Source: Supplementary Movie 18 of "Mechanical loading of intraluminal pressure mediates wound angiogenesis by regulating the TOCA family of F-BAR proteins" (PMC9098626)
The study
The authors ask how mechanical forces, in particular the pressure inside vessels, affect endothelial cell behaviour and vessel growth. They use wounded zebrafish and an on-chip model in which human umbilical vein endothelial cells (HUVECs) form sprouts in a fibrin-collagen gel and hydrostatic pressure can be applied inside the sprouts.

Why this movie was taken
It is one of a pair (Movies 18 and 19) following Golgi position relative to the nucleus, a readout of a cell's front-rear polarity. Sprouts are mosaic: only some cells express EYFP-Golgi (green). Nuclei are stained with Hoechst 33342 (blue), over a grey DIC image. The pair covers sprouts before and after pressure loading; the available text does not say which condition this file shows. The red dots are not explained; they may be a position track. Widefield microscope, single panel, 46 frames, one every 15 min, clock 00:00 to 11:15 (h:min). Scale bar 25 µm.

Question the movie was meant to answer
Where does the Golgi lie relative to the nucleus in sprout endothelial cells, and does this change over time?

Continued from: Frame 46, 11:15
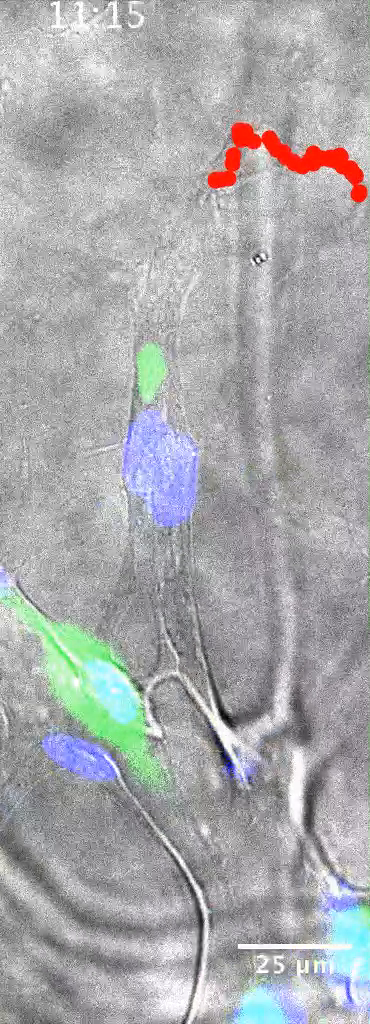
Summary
Endothelial sprouts advance as cells grip the matrix, protrude and haul their nuclei forward, often with the Golgi directing traffic toward the front. Here the two cells of the central sprout behaved differently. From 00:00 to 06:00 the leader's nucleus slipped back about 5 µm while the follower's closed a gap of roughly 16 µm until the two abutted. The EYFP-Golgi remained between them, remodelling from a fragmented ribbon to a compact cluster. From 06:00 to 09:00 the Golgi climbed past the leader's nucleus, and the follower slid alongside. By 11:15 the follower's nucleus appeared to edge about 5 µm ahead, some 36 µm from its start, while the leader's had slipped back about 7 µm in all. Beyond the nuclei, the sprout's finest process probably kept growing sideways. The dots end about 32 µm from where they began. A thin strand leading toward them becomes visible late on, and in the first frames of the companion movie it ends at the dot, so I read them as a tip track. The middle of that path was not visible in DIC. The EYFP-filled neighbour elongated around an almost stationary nucleus.

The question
The movie answers this partly. Measured against the follower, the Golgi stays ahead of the nucleus throughout: the frames at 00:00, 02:00, 05:00, 07:45 and 11:15 place their centres about 13–19 µm apart while both travel roughly 36 µm. Measured against the leader, the Golgi passes from about 19 µm behind to about 25 µm ahead. The steady spacing makes a persistently front-polarised follower the better reading. The companion movie continues this sprout for another 8 h. There the two nuclei separate again, and the Golgi drops back from ahead of the new front nucleus to its side, staying against that nucleus while the other falls behind. This also favours the follower as owner, though cell borders are never seen. The order of the pair makes this file probably the period before pressure loading. In the companion, the tip track also retreats about 33 µm, mostly between 03:00 and 05:00. That would fit pressure suppressing both polarity and extension, but neither file is labelled, only one Golgi is readable, and there is no unloaded sprout over the same later hours.

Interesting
First, the follower appears to overtake the leader (09:00–11:15) while the fine tip stays extended ahead of both. In mouse aortic explant sprouts, the tip cell is replaced several times within 36 h (PMC6594931), so this may be the same exchange in human cells. I am moderately sure; overlapping nuclei are the weakness, and which cell owns the fine process is unknown. Mosaic membrane and nuclear labels in different colours, imaged in 3D, would test it.

Second, the Golgi sometimes moves before the nucleus: a thin extension projects forward at 08:00 with the nuclei still, and the follower's nucleus advances by 09:00. Microtubule-based repositioning may set direction before nuclear transport. My confidence is low to moderate, given 15-minute sampling. Endothelial cells can polarise without centrosomes but need microtubules stabilised by CAMSAP2 (PMC5898915), so faster imaging with centrosome and CAMSAP2 manipulation, plus dynein inhibition, would test it.

Third, the follower leaves the stalk-base nucleus behind: their separation grows from about 50 µm at 05:00 to 70 µm at 11:15. The stalk may be stretching or thinning, which could affect its lumen. The separation is fairly certain; its meaning is a guess. A junction marker, lumen tracer and junctional laser cuts would show whether the cells remain connected under tension.

